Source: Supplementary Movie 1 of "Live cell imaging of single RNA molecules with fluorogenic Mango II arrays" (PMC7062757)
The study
The authors build a tag for RNA from 24 repeats of the Mango II aptamer (M2x24), a short RNA that makes the dye TO1-Biotin (TO1-B) fluoresce when it binds. They test the tag in cultured mammalian cells and compare it with the established MS2 tag.

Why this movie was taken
It is a live-cell test of the tag. Cos-7 cells (monkey fibroblast-like line) express mCherry-M2x24: the mCherry coding sequence, a stop codon, then the Mango array in the 3' untranslated region. Cells are in 200 nM TO1-B. Green (top panel) is TO1-B, which reports the tagged mRNA plus any background from the dye; red (middle) is mCherry protein translated from that mRNA, not a label on the RNA; the bottom panel is the merge. Widefield microscopy, 226 ms per frame, about 41 s in all; clock in min:sec. Scale bar 10 µm. No nuclear or membrane marker is shown.

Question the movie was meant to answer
In a living cell expressing the tagged mRNA, how is the TO1-B signal distributed, how does it change over time, and how does it compare with the mCherry signal?

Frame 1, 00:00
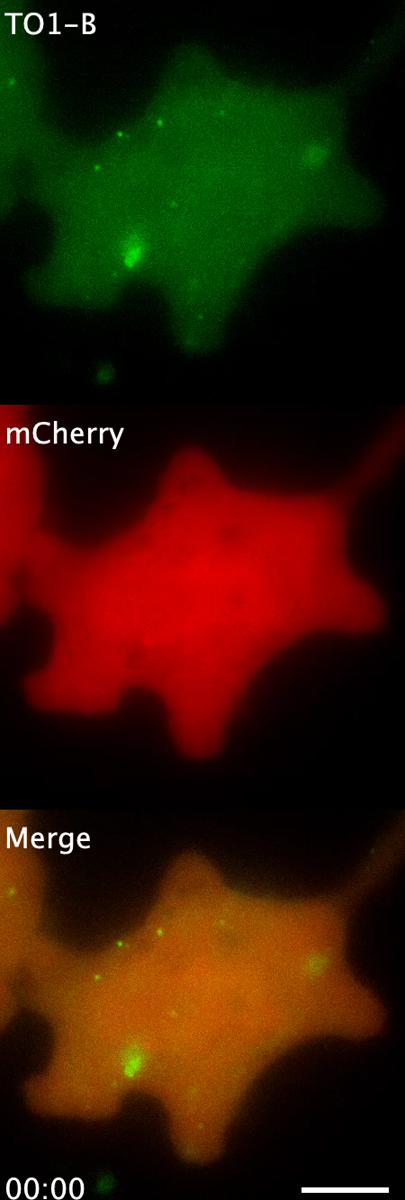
This Cos-7 cell transcribes an mRNA that ribosomes read as mCherry up to the stop codon, leaving the Mango array downstream in the 3′ untranslated region, where it can fold and bind TO1-B. Binding restrains the otherwise dim dye and makes it fluoresce, with up to 24 sites concentrating signal on each transcript. The dye therefore reports where the message may be, while mCherry shows that it has been translated; once released, the protein diffuses independently of its mRNA. Frames every 226 ms will test whether TO1-B signals move as mobile RNA particles would.

The cell is already well into expression, since mCherry fills its body and protrusions, brightest where the cell is thick, apart from small darker areas that are probably organelles excluding it. TO1-B also gives a broad haze, probably mixing out-of-focus or fast-moving mRNA with dye background, plus scattered compact foci, several near one margin. A cluster a few micrometres across, brighter at one end, sits beside a concave edge in a zone where mCherry is about a tenth dimmer than alongside. Organelles probably crowd there, so it could be dye held in vesicles or RNA gathered among them; one image cannot decide. A second, fainter and blurrier patch lies in the opposite half of the cell. A faint TO1-B spot outside the cell cautions that not every signal need be mRNA. The foci could be single transcripts or multi-RNA particles.

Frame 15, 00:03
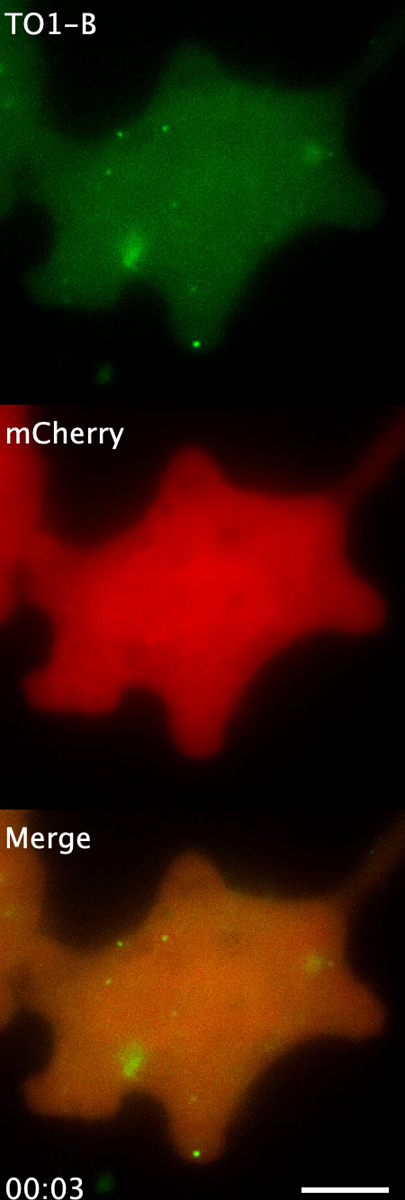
The TO1-B foci behave as separate particles with different mobility, as expected if some are free or carried and others tethered. Along the upper margin, one focus stays fixed while a neighbour wanders about a micrometre inward and then partly back. A third lingers, then shifts almost a micrometre within half a second and settles again. That burst could be a brief motor-driven run or a release from confinement; one step cannot separate them, and vesicles holding dye could move similarly.

At the tip of a protrusion, a compact focus flickers into view after about a second, then brightens and stays. It probably drifted into the focal plane or was caught at the tip, since a nuclear transcript could hardly be made and travel there so quickly. The large cluster holds its position while its bright interior loses contrast, through internal rearrangement, focus or dye bleaching. mCherry remains evenly spread with no matching spots, so the foci are not concentrations of the translated protein.

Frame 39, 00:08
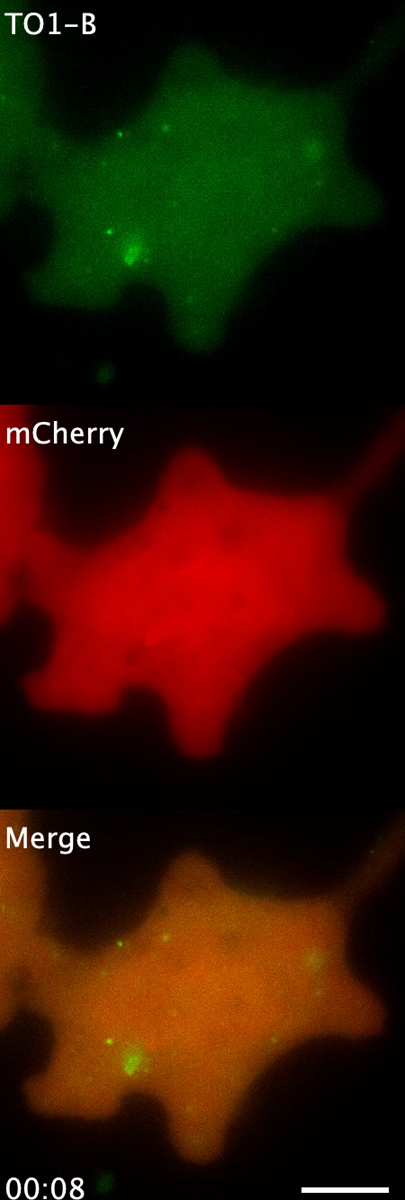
The TO1-B particles keep exchanging with their surroundings while the large cluster stays anchored. A shoulder forms on the cluster's side facing the cell interior, then a faint spot lies beside it. This spot sharpens into a bright focus, dims and brightens again, always roughly 3 µm from the cluster's centre. It may be tagged RNA released from the cluster yet still confined nearby, or a separate particle moving through the focal plane. Recovering brightness argues against bleaching of a single particle. The cluster now looks grainier, with dim specks alongside, suggesting an assembly of smaller units, either RNA particles or dye-containing vesicles.

The protrusion-tip focus, which I said had stayed, keeps its brightness for more than a second and then drops by about nine-tenths between two consecutive frames, leaving a faint blur nearby. Up to 24 dyes on an RNA should bleach gradually, so the whole particle more likely broke loose and left the focal plane; any capture there was brief. Another focus in that protrusion drifts about a micrometre tipward, slowly and unsteadily enough for confined diffusion. The margin focus remains fixed, probably tethered. Unchanged mCherry and a steady cell outline mean the particles move within a cell that is itself still.

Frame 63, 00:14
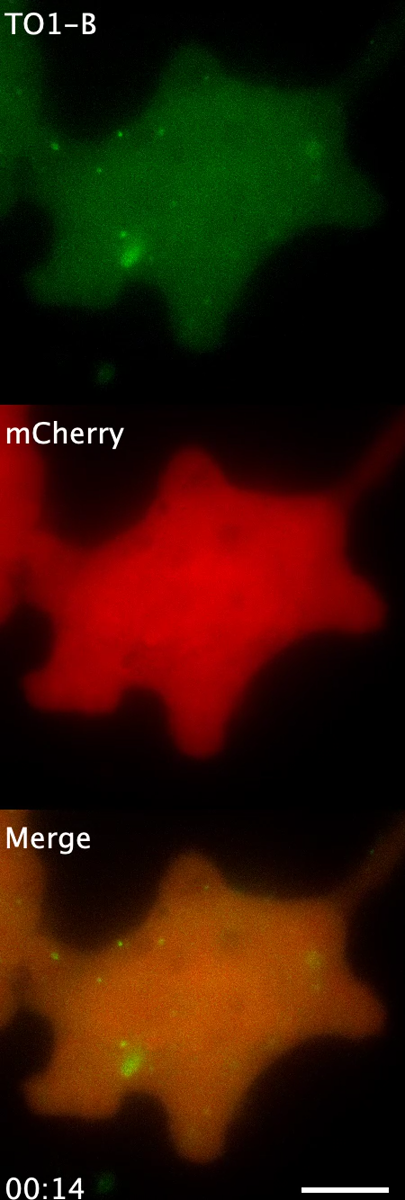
The bright TO1-B particle beside the large cluster now moves towards it. It hovers for a little over a second and slips outward to nearly 4 µm from the cluster's centre. Then, within about a second, it covers some 1.7 µm and closes to about 3 µm, before drifting unsteadily to about 2.5 µm, still separate. Most of the approach therefore comes in one burst. The rest of its wandering corresponds to diffusion near 0.1 µm²/s, as measured for slow β-actin mRNA in fibroblasts (PMC4764586), and that would seldom carry it so far in one second. A short motor run or a brief release into freer cytoplasm is possible, for an mRNA-protein particle or a vesicle. The approach weakens my suggestion that the particle was held at a roughly constant distance, and it shows no fusion or capture. The dim specks on the cluster's other flank fade as the cluster becomes a smoother oval, by rearrangement or movement in depth.

Inside the upper margin, a second focus wanders about a micrometre, fading and returning, while the margin focus stays put. Another brightens in the narrow region facing the neighbouring cell and persists. Reappearing in nearly the same place suggests movement through the focal plane, not synthesis and decay. mCherry shows no matching spots or shifts, as expected of freely diffusing protein.

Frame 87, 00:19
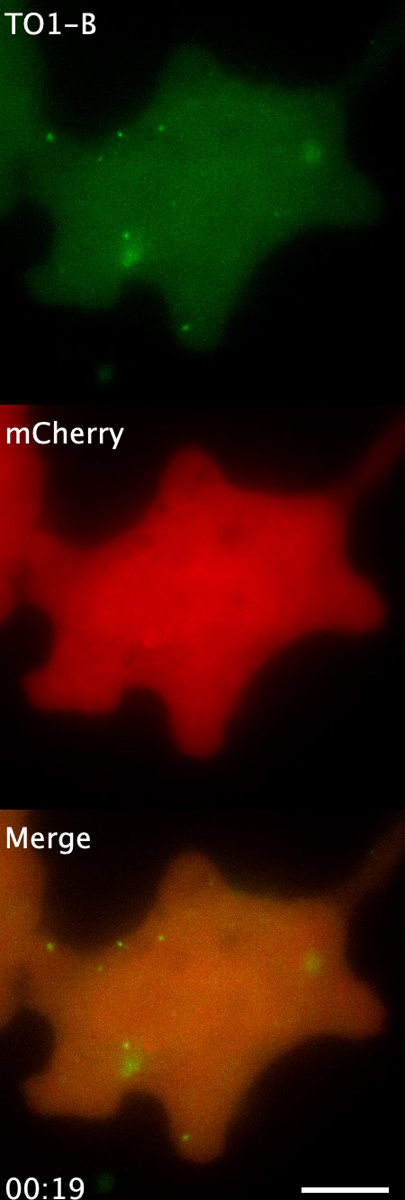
A TO1-B particle now meets the second, fainter patch in the opposite half of the cell. It sharpens about 2 µm away at 00:17, advances 1.3 µm in under two seconds until it touches the patch's edge, then loses its outline as the patch brightens by about half and settles back. It may have joined the patch or simply passed over it and out of focus; the approach is within reach of diffusion as well as a short motor run.

In the protrusion beside the large cluster's concave edge, a focus appears within a second, moves about 1.5 µm along the edge toward the tip over some two seconds, turns back, nearly fades and recovers. That reversal and the recovered brightness fit constrained diffusion through the focal plane better than sustained motor transport or bleaching. The focus facing the neighbouring cell shifts about a micrometre within a second, then hovers, a speed compatible with diffusing mRNA or a short motor run. The margin focus stays tethered.

The cluster's satellite dissolves into haze for over two seconds, then a sharp focus returns about 2 µm from the centre, either the same particle refocusing or another replacing it. The cluster ends broader and grainier, supporting an assembly of smaller units; RNA and dye-filled vesicles both remain possible. mCherry stays evenly distributed, without matching foci.

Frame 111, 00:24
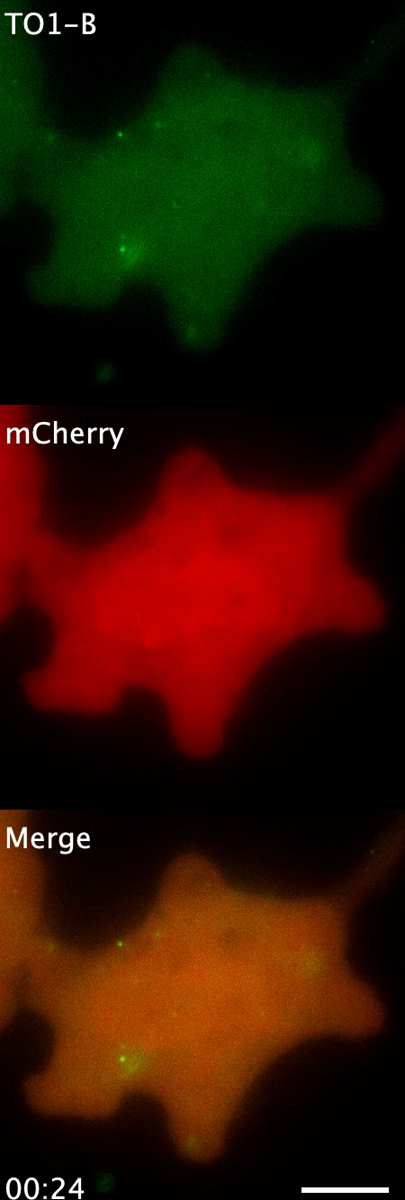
The bright TO1-B particle beside the large cluster works its way along the cluster's flank. It covers about 1 µm in the first two seconds, hesitates with a sideways shift, then advances again, ending about 1.5 µm from the centre. Travel at a few tenths of a micrometre per second with pauses fits a tagged mRNA particle or dye-filled vesicle diffusing close to a surface or loosely bound to it, though slow motor transport is possible. A fainter particle now lies near its former position, so several particles may share this space. The cluster itself dims and blurs and its graininess comes and goes. Because the margin focus stays equally sharp, the microscope's focus has held, so the cluster's own parts are probably shifting in depth.

At the second patch, a focus emerges at the inner edge at 00:22 and moves about 1.4 µm away in just over a second, so particles are found leaving this region as well as approaching it; whether it had been part of the patch is unknown. The particle near the protrusion tip alternates between a compact focus and a broad blur while staying within about a micrometre, which suggests confined movement in depth. The focus facing the neighbouring cell fades after about three seconds, leaving at most a faint trace, while the margin focus stays tethered. mCherry remains unchanged.

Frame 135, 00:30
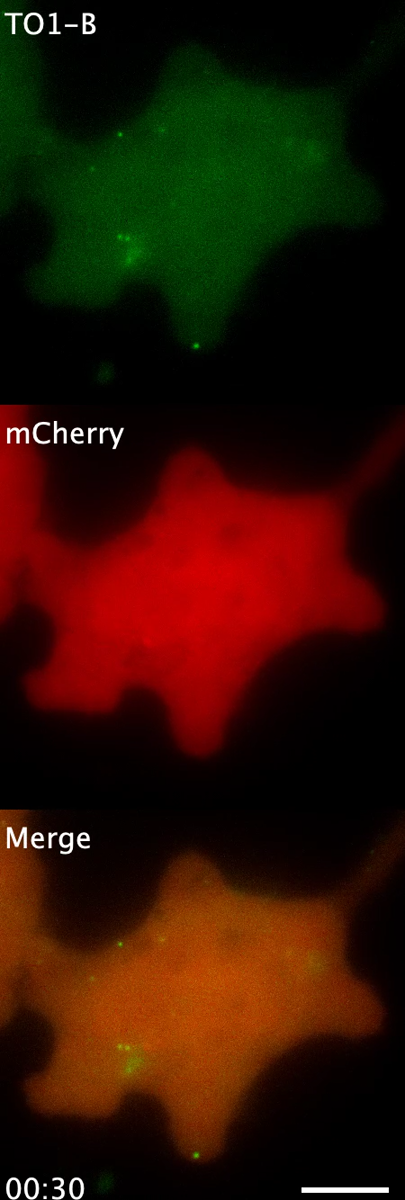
The bright TO1-B particle beside the large cluster turns back from it and pairs with the fainter particle nearby. From about 1.4 µm apart they close to less than a micrometre, blur together, and separate again while the line joining them swings round. They end side by side, just under a micrometre apart and over 2 µm from the cluster's centre. Two mRNA-protein particles sharing a confined pocket or loosely linked would do this, as could two vesicles; their renewed separation argues against lasting fusion. The retreat shows that the earlier approach was not steady delivery.

In the protrusion, a blurred particle fades, and faint signal reappears progressively nearer the tip, becoming a sharp focus by 00:28 that remains there. If it is one particle, it covered about 1.4 µm in roughly four seconds, compatible with diffusion and refocusing in a thin tip; tethering is possible, though the earlier tip focus left. Another focus appears inside the upper margin and drifts about a micrometre. The margin focus stays fixed, and mCherry shows no matching redistribution.

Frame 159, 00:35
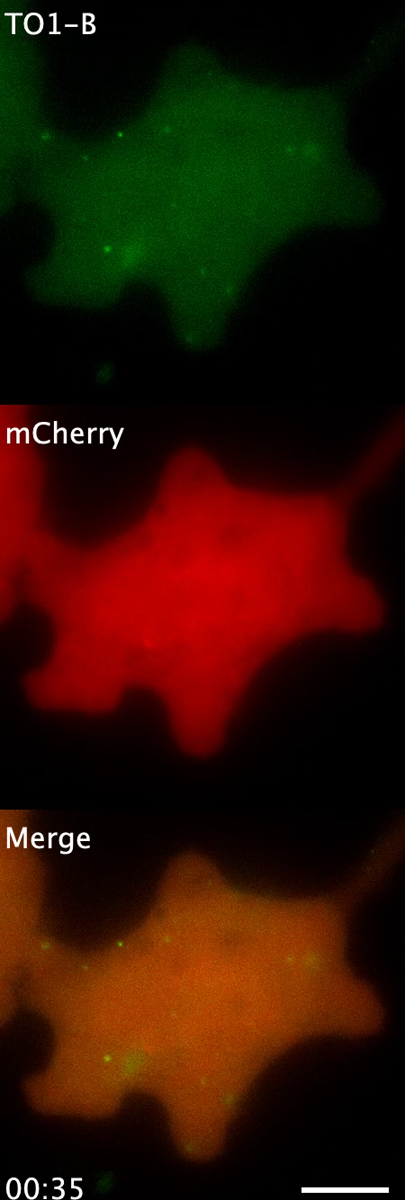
The two TO1-B particles beside the large cluster come apart, so their pairing was brief. They nearly touch at 00:31, are about 1.3 µm apart a second later, then one is lost. The remaining signal dims to a blur, and a sharp focus next appears about 1 µm farther out, ending almost 3 µm from the cluster's centre. If this is one particle, that is a diffusive hop for an mRNA-protein complex, or a short motor run; a vesicle could do the same. The cluster stays anchored while its bright end melts into smooth haze. The margin focus keeps its sharpness and brightness, so a change of the microscope's focus is not the cause; bleaching, dispersal or movement of the cluster's own parts in depth could be.

At the second patch, another focus travels about 2 µm in 1.4 s from beside it onto its edge, then is lost in its glow by 00:35. The protrusion-tip particle also leaves: it creeps inward, blurs about 1 µm from its starting point by 00:33 and almost vanishes. My earlier remark that it remained holds only for a few seconds, which argues against lasting tethering. New foci appear near the protrusion's base, and one returns facing the neighbouring cell. The margin focus stays fixed and mCherry is unchanged, again showing independence from the translated protein.

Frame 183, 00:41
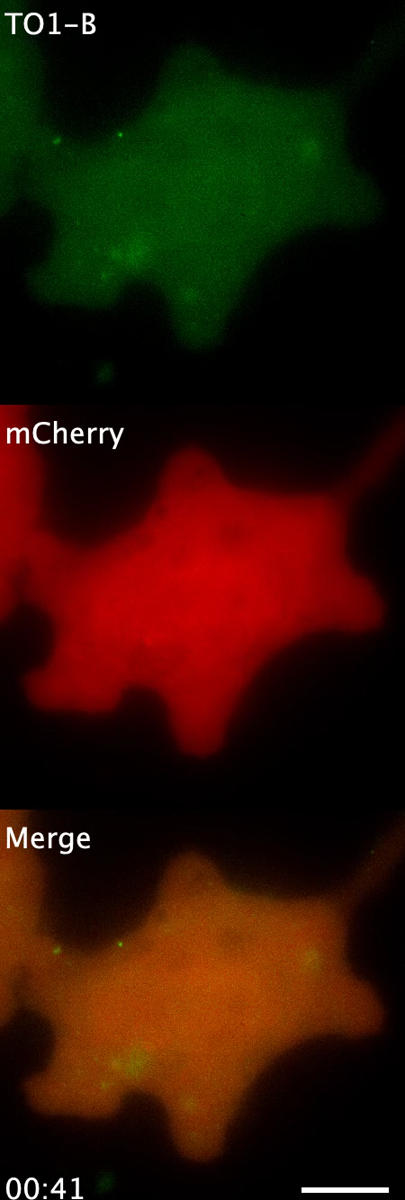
One TO1-B-labelled particle now makes the only clearly directed run so far, which points to motor-driven transport. From the far side of the protrusion's base it crosses toward the concave edge, covering roughly 4.5 µm in under six seconds at about 0.75 µm/s and blurring toward the end. Nearly every step goes the same way, and its squared displacement grows almost with the square of time, as in a steady run; diffusing foci elsewhere spread roughly in proportion to time or less, near 0.1 µm²/s. Such a run fits a kinesin or dynein carrying tagged mRNA or a dye-filled vesicle along a microtubule, though no motor or track is labelled here. Facing the neighbouring cell, one focus creeps over a micrometre inward while a fainter one drifts the opposite way, which argues against bulk flow or whole-cell drift.

Beside the cluster, the bright focus wanders about 3 µm from its centre, blurs, and a sharp focus appears about 2 µm away at 00:40. A blur beside the cluster and a dimmer focus farther out follow, so identity is uncertain. A tip focus lasts only briefly. The margin focus stays fixed and mCherry even, so TO1-B foci do not follow the translated protein; this cell alone cannot prove that they are mRNA.

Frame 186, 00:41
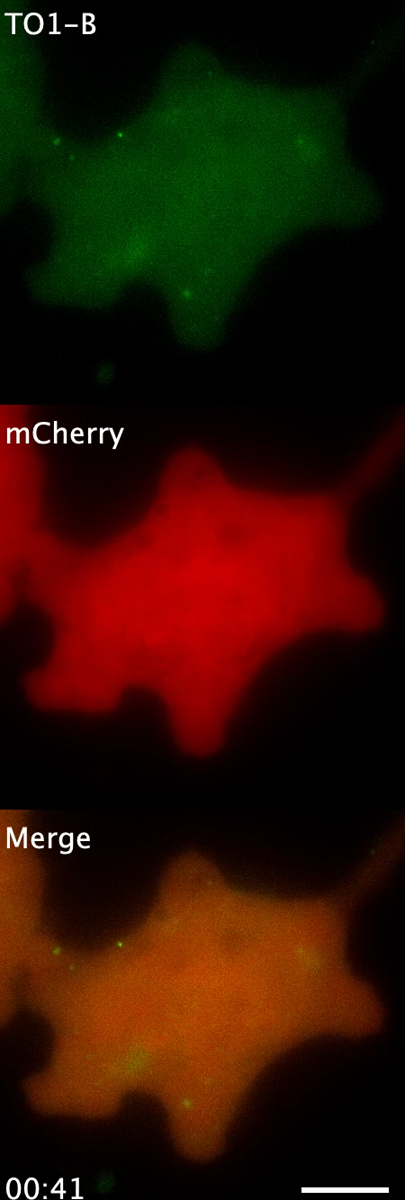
In this final stretch of about 0.7 s, the TO1-B particle that crossed the protrusion's base is probably still travelling. Its blur sharpens into a bright focus about 0.4 µm farther in the same direction, close to the pace of its run, so the blurring was defocus, not disassembly or bleaching. The interval is too short to be certain that the run continues. Other particles mostly move in depth: a focus nearly 4 µm away brightens and fades within half a second, and another persists near the neighbouring cell. Beside the cluster, both satellites lose definition, probably by leaving focus, while the cluster stays anchored.

New mRNA production could hardly explain such quick appearances. The movie ends with the same mixture of mobile and fixed TO1-B particles over haze, but with the large cluster reduced to a faint glow and the haze itself dimmer. The margin focus is still fixed and mCherry has no matching spots, so TO1-B is distributed unlike the translated protein. That fits cytoplasmic tagged mRNA, without excluding dye-filled vesicles.

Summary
The cell transcribes a message that ribosomes translate into mCherry. Its untranslated Mango array can bind TO1-B, making the dye fluoresce, while the released protein spreads independently. At 00:00, mCherry already fills the cell, whereas TO1-B shows broad haze, compact foci, a cluster a few micrometres wide beside a concave edge and a fainter patch in the opposite half.

Over 41 s the foci behave as separate particles. One at the upper margin and a dim one in the interior stay fixed. Near the cluster, a bright particle is present at 00:08, touches the cluster's flank at 00:24 and is nearly 3 µm from its centre at 00:35, though one continuous identity is uncertain. Other particles move onto or away from the second patch (00:17 to 00:19, 00:22, 00:33). Protrusion-tip foci come and go, one vanishing between two frames. From about 00:35, a focus runs across the protrusion's base, still moving at 00:41. The cluster stays anchored but fades into haze. Tagged mRNA-protein particles, mostly diffusing, some held and at least one probably carried by a motor, would explain this; dye-filled vesicles could contribute.

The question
TO1-B forms a cytoplasm-wide haze with discrete foci, one prominent cluster and one fainter patch (00:00). The foci move independently, pause, and appear or vanish within seconds, often probably by changing depth (00:08, 00:24, 00:35, 00:41). Wandering foci diffuse at roughly 0.1 µm²/s, like the slow fraction of β-actin mRNA in fibroblasts (PMC4764586). The cluster loses about three-quarters of its excess signal, the haze about a quarter and mCherry about a tenth. mCherry has no spots that track the foci, as expected of diffusible protein separated from its mRNA.

This cell alone cannot assign the foci to mRNA, but the companion movies help. In the same dye, the cell expressing mCherry-MS2v5x24 without Mango shows only weak haze and no comparably bright moving foci, although display settings may differ. Where the RNA carries both tags, most cytoplasmic TO1-B foci coincide with the MS2 coat protein. The mobile foci here are therefore probably tagged mRNA; the haze, cluster and fixed foci are less secure, and single transcripts cannot be counted.

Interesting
The margin focus stays fixed to within tens of nanometres and loses only a few per cent of its brightness while the haze fades by a quarter. Tethered mRNA is one reading, but the companion control also contains bright, motionless, non-fading specks without any Mango RNA, so it may not be RNA at all. Fixing the cell and probing the same focus by single-molecule FISH would settle this; if RNA is there, depolymerising actin or microtubules in other cells would test the tether.

The cluster fades far more than the margin focus without leaving its place, in a zone where mCherry is about a tenth dimmer, as if organelles crowd there. The margin focus stays sharp, so loss of focus across the field is unlikely; bleaching, dispersal, dye loss from vesicles or the cluster's own movement in depth could each contribute. Fast z-stacks, reduced illumination, granule and lysosome markers, and untagged cells in the same dye would separate these.

A focus crosses about 4.5 µm of the protrusion's base in under six seconds at about 0.75 µm/s, nearly every step the same way, while others meander. A motor-driven run is likely, though it is one track and its cargo could be an RNA particle or a vesicle. Tracking many particles against labelled microtubules, with and without nocodazole, would test it.

